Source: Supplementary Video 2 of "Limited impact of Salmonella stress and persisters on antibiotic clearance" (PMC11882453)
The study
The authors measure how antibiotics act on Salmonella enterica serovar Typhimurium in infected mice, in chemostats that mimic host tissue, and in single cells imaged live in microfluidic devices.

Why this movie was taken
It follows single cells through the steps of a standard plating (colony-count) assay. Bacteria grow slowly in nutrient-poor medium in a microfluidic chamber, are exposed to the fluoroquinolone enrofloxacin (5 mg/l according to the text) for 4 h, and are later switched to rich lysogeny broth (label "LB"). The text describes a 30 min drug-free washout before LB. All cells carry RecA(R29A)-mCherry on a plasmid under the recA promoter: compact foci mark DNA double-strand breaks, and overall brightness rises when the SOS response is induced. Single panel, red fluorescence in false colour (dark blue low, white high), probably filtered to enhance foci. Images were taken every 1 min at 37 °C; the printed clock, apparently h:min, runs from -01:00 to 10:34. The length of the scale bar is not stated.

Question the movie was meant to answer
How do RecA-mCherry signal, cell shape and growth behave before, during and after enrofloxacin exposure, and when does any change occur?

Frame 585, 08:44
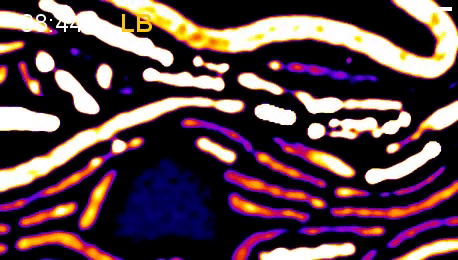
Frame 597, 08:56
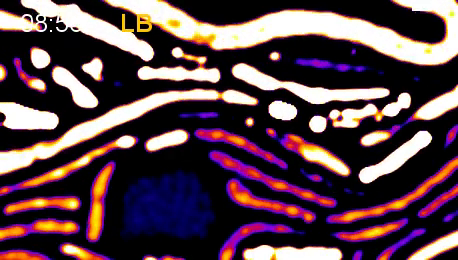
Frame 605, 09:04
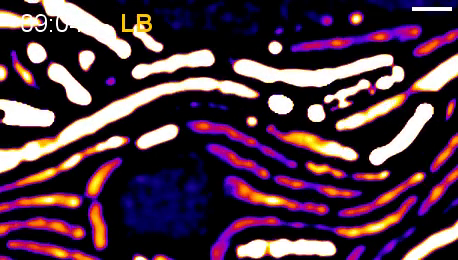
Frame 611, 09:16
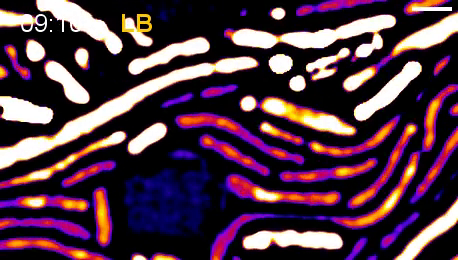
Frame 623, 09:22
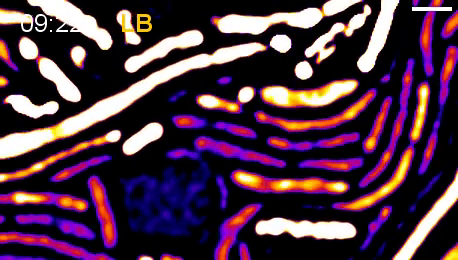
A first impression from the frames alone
A filament and its shed end lose signal in the same two-minute window, as if sister compartments share a lysis clock. Seen: the filament above the pillar sheds a saturated end body, visible as a separate piece from about 08:36. Nearly an hour later, between 09:22 and 09:24, the filament and the round body at its tip vanish together while most neighbours stay. At the right, an end segment and its parent vanish together between 09:10 and 09:12. The identity of the round body with the shed end is traced through sparse frames, so it is probable rather than certain. Established: Salmonella commonly carries SOS-inducible prophages, and phage lysis is timed by a holin. Inference: compartments that inherit the same induced state could lyse in step. A cytoplasm still connected, or one rupture mechanically triggering its neighbour, are alternatives.

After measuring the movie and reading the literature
Filament and its end piece vanish together
In one movie, one very bright Salmonella filament recovering from enrofloxacin and the compact body at its tip lost their fluorescence within the same two minutes (1 of 1 clearly gapped pair), which cannot show whether sister compartments share a lysis clock or were simply still joined.

The tests that would show a shared lysis clock could not be run: no statistics on sister loss times, no stain for separation, no phage or lysis marker, and only every second frame decoded. What follows is therefore a description of 2 pairs, chosen because they vanished together, of which 1 shows a long gap.

Hours after enrofloxacin was removed and rich medium supplied, many Salmonella in this field are long and intensely RecA-mCherry-bright. Some then lose all signal abruptly.

The joint loss is real for the filament above the pillar. Its tip body can be followed from frame 531 to 623, with hand re-seeding after a stage shift. It is already a compact, brighter pole at 07:42-07:56, earlier than the first reader placed it. Between 09:22 and 09:24 the body, the main filament and its left part all vanish, while bright neighbours, including a second round body, stay in place and in focus. The clear field-wide focus dip comes later, at 09:48.

The right-hand pair also vanishes in one interval, 09:10-09:12, but the pieces were joined at 09:06 and by a faint bridge in the last frame before loss. It is better read as one cell with a narrow waist, and its parent lies at the frame edge during a field shift.

Joint loss does not establish a clock. The display is Laplacian-filtered, which puts a black surround beside bright cells and can hide a thin link. Gaps open and close again within filaments here. Against my preferred reading, the gap in the first pair was dark in most frames for over half an hour and the body rounded up, as a separate compartment might. It narrowed to 8.5 px with a faint bridge just before loss. One joined or touching chain rupturing would explain this, as would detachment: the giant top filament fades over about four minutes leaving a ghost, whereas this filament leaves none.

Large saturated cells vanish at roughly 0.4% per two minutes (5 losses counted by eye over 1402 object-intervals). Chance coincidence is thus unlikely, but that does not separate clock from contact. No loss was detected in Video 3, with imperfect recall, and Video 1 has no saturated cells: there is no replication.

In the source paper, the passages read, Fig. 3 and Extended Data Fig. 1 do not report lysis or its timing. Prophage lysis in fluoroquinolone-treated Salmonella is known from abstracts, none opened.

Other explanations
1. Shared inherited lysis programme (prophage holin clock or similar) in truly separate sisters: about 10%. For: long dark gap in 1 pair; prophage induction by fluoroquinolones in Salmonella (abstracts). Against: 1 gapped pair only, chosen afterwards; near-contact in the last frame; no phage or dye marker.
2. Separate compartments, one rupture mechanically triggering the touching neighbour: about 15%. For: approach to 8.5 px at 623. Against: other close bright cells survived.
3. Detachment or washing-out of the chain rather than lysis: about 12%. For: no ghost is left at 625, whereas the giant filament leaves an orange then dim ghost over about 4 min; field shifts occurred shortly before. Against: neighbours scarcely move at 623-625.
4. Chance or focus: about 3%. Loss of focus is not supported for pair 1, as neighbours stay sharp.

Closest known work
No paper other than the source was opened; those below were read as search abstracts only. Nearest: PMC10433948, Gifsy-1 prophage induction in S. Typhimurium after ciprofloxacin reduces persisters, and gyrase inhibitors induce lysis; same organism and drug class, sister timing not mentioned in the abstract. PMC12626290: prophage induction and fluoroquinolone tolerance in Salmonella; same difference. PMC4834629: explosive lysis in Pseudomonas through a prophage endolysin; sudden loss of content is alike, organism and linked sisters differ. PMC10896071: levofloxacin-treated Pseudomonas show explosive lysis and filaments. PMC6414640: E. coli ofloxacin persisters filament with strong SOS. One search on sister lysis timing returned nothing on synchrony. What is left as new is only the joint loss in 1 gapped pair, with its cause untested.

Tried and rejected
Tests the claim needs and their state. (a) Sister loss-time differences against unrelated neighbours: not run, with only 1 gapped pair. (b) Separation of the compartments by phase or membrane stain: not possible here. (c) Phage or lysis marker, prophage-cured strain: not available. (d) The minute between decoded frames: the main file could not be reopened. (e) A full count of shed ends, including discordant ones: not done; a dimmer filament with a white pole divides at 635 without loss, which is neither for nor against.
Rejected: the second round body as the lost one, since the tracked one is lost; focus loss at 623-625. Simple overlap tracking gave too many false losses from motion and shifts; drift-tolerant versions still missed visible losses, so absence in Video 3 is weak.

